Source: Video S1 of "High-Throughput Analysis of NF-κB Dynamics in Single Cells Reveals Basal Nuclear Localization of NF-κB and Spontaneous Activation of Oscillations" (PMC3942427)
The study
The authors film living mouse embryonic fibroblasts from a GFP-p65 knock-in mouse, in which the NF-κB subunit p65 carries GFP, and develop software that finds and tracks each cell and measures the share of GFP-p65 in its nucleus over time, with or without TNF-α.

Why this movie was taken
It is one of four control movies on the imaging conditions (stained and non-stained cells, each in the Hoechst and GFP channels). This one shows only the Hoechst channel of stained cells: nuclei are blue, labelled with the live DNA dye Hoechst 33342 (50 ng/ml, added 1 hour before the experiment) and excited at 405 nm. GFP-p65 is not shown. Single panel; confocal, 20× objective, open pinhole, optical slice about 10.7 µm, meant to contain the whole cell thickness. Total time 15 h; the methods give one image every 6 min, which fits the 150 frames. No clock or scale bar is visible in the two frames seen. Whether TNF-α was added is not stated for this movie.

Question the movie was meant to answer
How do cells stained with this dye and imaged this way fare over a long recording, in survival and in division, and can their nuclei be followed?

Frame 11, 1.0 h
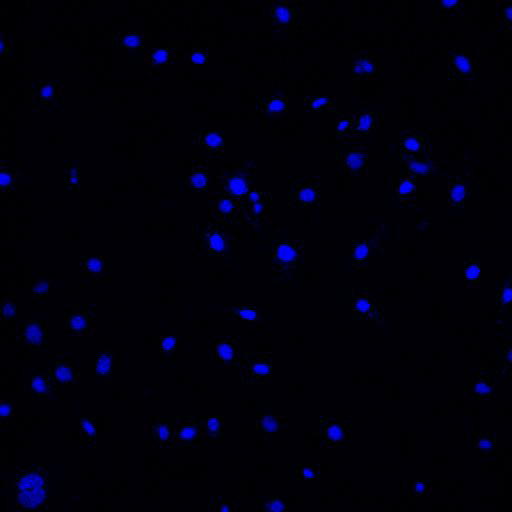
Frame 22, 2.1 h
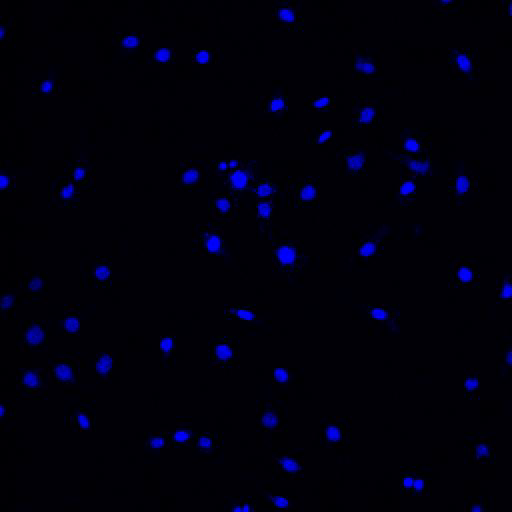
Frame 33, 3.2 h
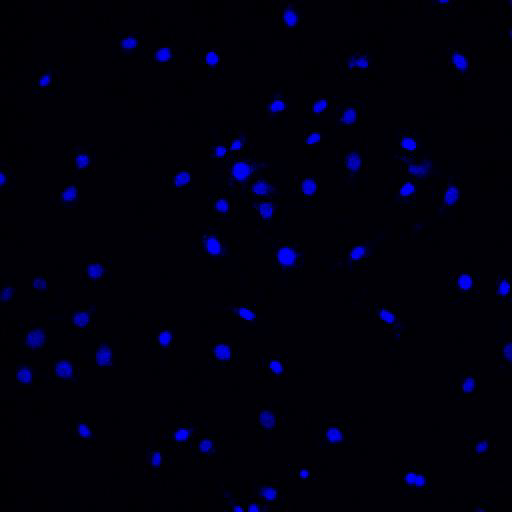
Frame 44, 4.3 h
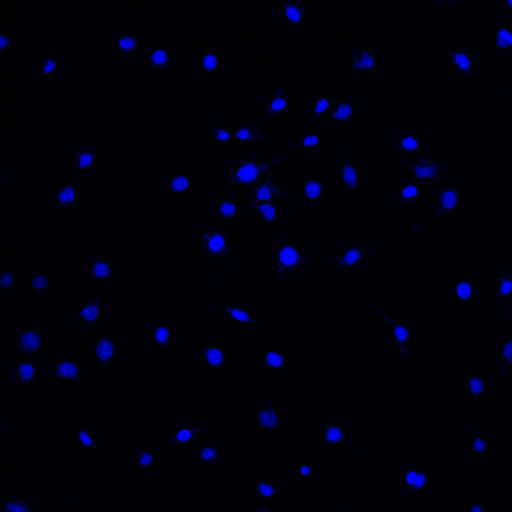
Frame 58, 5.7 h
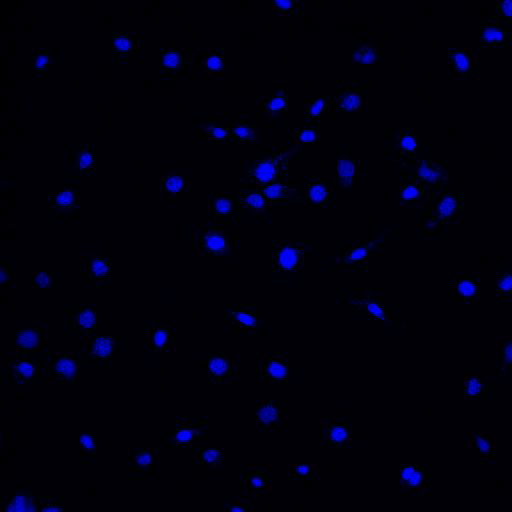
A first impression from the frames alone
Most daughter pairs fail to disperse, and two pairs come back into contact hours after mitosis. Seen: the 1.9 h sisters sit about two nuclear lengths apart until about 11 h, then snap into a touching pair within minutes and afterwards move and pivot as a unit. The 8.8 h sisters stay about 5 h with nuclei tapered toward each other, then return along that axis and touch by about 14.4 h. Followed through the contact sheets, the 0.6 h sisters pivot around each other and are still immediate neighbours at 15 h, which the notes did not link up. Only the left-edge pair steadily moves apart, although those sisters also remain neighbours. Established: sister cells can stay linked by an uncut midbody bridge, and trapped chromatin can delay abscission or make the furrow regress. Minor-groove dyes bind the AT-rich satellite DNA that surrounds mouse centromeres, so a segregation or abscission defect is a plausible dye effect. Inference: sisters here may remain tethered for hours under elastic tension. Ordinary adhesion between neighbours could also do it.

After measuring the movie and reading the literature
One sister re-contact is death, another is unresolved
Two of six sister-cell pairs come back together hours after dividing, but the companion green movie shows one of these pairs rounding up and apparently dying together, while the other either failed to finish dividing or simply moved back into overlap.

No test in these movies can show whether sisters are still tied by a midbody or a DNA thread, and no unstained pair was followed long enough to compare late re-contact. The cause proposed by the first reader is therefore untested.

The movements are real. Two of six visible sister pairs came back into contact, with stage drift below one pixel per frame. The companion GFP movie suggests two different events.

The sisters born at 1.9 h sat 21-28 px apart until frame 110. Then one shrank from 140 to 87 px and moved toward its sister in a single 6-min step; within about three more frames the sister had collapsed too. Both became small bodies with GFP two to three times brighter. At frames 134-136 the GFP abruptly fell. Two unstained cells show the same course. I read this as joint death of both sisters in one pair, about 85%; there was no death marker and no fragmentation, and GFP recovered slightly afterwards. No axial GFP link was found.

The sisters born at frame 87 moved to 29-36 px apart, kept their nuclei at the facing edges for about five hours, then closed from 31.7 to 16.5 px in four frames, starting about 5.4 h after anaphase. They end in what looks like one rounded GFP outline. Late furrow regression is an even bet. Against it, the faint axial GFP ridge also occurs in a pair that spread apart, and the bright mid-plane after contact could be blur between nuclei that nearly touch. Compression hides any DNA thread, and a nuclear tip ends on a block corner. Simple overlap is nearly as likely. Binucleation 4.6-12 h after anaphase is already published for cells with chromatin bridges.

'Most pairs fail to disperse' is weak. Unstained sisters read by eye about 4.5 h after division were often 25-37 px apart, overlapping the stained values; the left-edge pair reached 61 px.

The 1.4 h division, not noted by the reader, is clearer: it leaves two nuclei in one cell from the start. That is 1 of 6 stained against 0 of 10 unstained divisions, far too few to blame the dye, and one unstained division gave three bodies. An upper-right cell stayed round for about 6 h, but its nucleus was already lobed when first clear. The paper reports no segregation defects; this one cell is a reason to look again, not a refutation. Overall this is at most a further case of a known kind.

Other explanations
Two separate cells moving back into overlap (8.8 h pair). For: sisters often stay in touch, in unstained cells too, and blur explains the GFP. Against: 32 to 16 px in 4 frames along the division axis, one rounded outline. About 40%.

Midbody recoil as the cause of the 1.9 h snap. For: the first sister moved toward the second while shrinking. Against: retraction in dying cells explains it; mid-plane GFP not peaked on the axis. About 10%.

Ordinary closeness of sisters (for 'fail to disperse'). For: unstained pairs read by eye about 4.5 h after division lay at about 25-70 px, several at 25-37; one pair's identity is uncertain and two have shorter follow-up. Stained pairs lay at about 19-42 px at a similar age. Against: two of four stained pairs are at the low end. About 75%.

Dye-plus-light damage to division. For: 1 of 6 stained mitoses gave a two-nucleus cell at once, against 0 of 10 unstained; one upper-right cell stayed round for about 6 h. Against: 1/6 against 0/10 is no significant difference; one field each; one unstained division gave three bodies; the upper-right cell already shows two chromatin lobes at frame 46 and was never seen entering mitosis. About 35%.

Drift or spliced frames: not supported. Tracker swap: not seen in both channels.

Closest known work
Nearest: PMC3343085 (opened). Human mammary epithelial cells with persistent chromatin bridges became binucleate by furrow regression 4.6-12 h after anaphase onset. Same: the delay (about 5.4 h here). Differs: H2B-GFP, visible bridges and several cells there; one mouse fibroblast pair, no bridge seen and union unproven here. Left as new: at most one possible example in Hoechst-stained fibroblasts.

PMC4718638 (opened): bridges can persist past mitosis, delay abscission or make the furrow regress. No dye.

PMC10509460 (opened): SiR-Hoechst plus light causes anaphase bridges that obstruct segregation and cytokinesis; cites Hoechst phototoxicity. Different dye, light and cells.

PMC5962532 (opened): SiR-Hoechst DNA damage and arrest; says Hoechst 33342 is known to cause DNA damage.

PMC6303304 (abstract only): sister-cell correlations under a drug, related to joint death. PMC5823655 and PMC6702736 (abstracts only): delayed abscission and binucleation in fibroblasts after loss of adhesion.

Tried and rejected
Automatic listing of bright GFP cells as mitoses: too many false groups in the unstained movie, replaced by eye. A first tracker merged the 8.8 h and left-edge sisters; re-seeded. Random-neighbour control: only 8 pairs, some of them sisters or the same cells, not used. Search for a DNA thread in log-scaled Hoechst: only compression blocks. Mid-plane GFP as a bridge test: not specific, the left-edge pair shows it too. Unstained Hoechst movie: no usable signal. My own 0-of-10 unstained comparison: withdrawn as a test of late re-contact, because follow-up is too short. Prolonged mitosis in the upper-right cell: withdrawn, mitotic entry not seen.

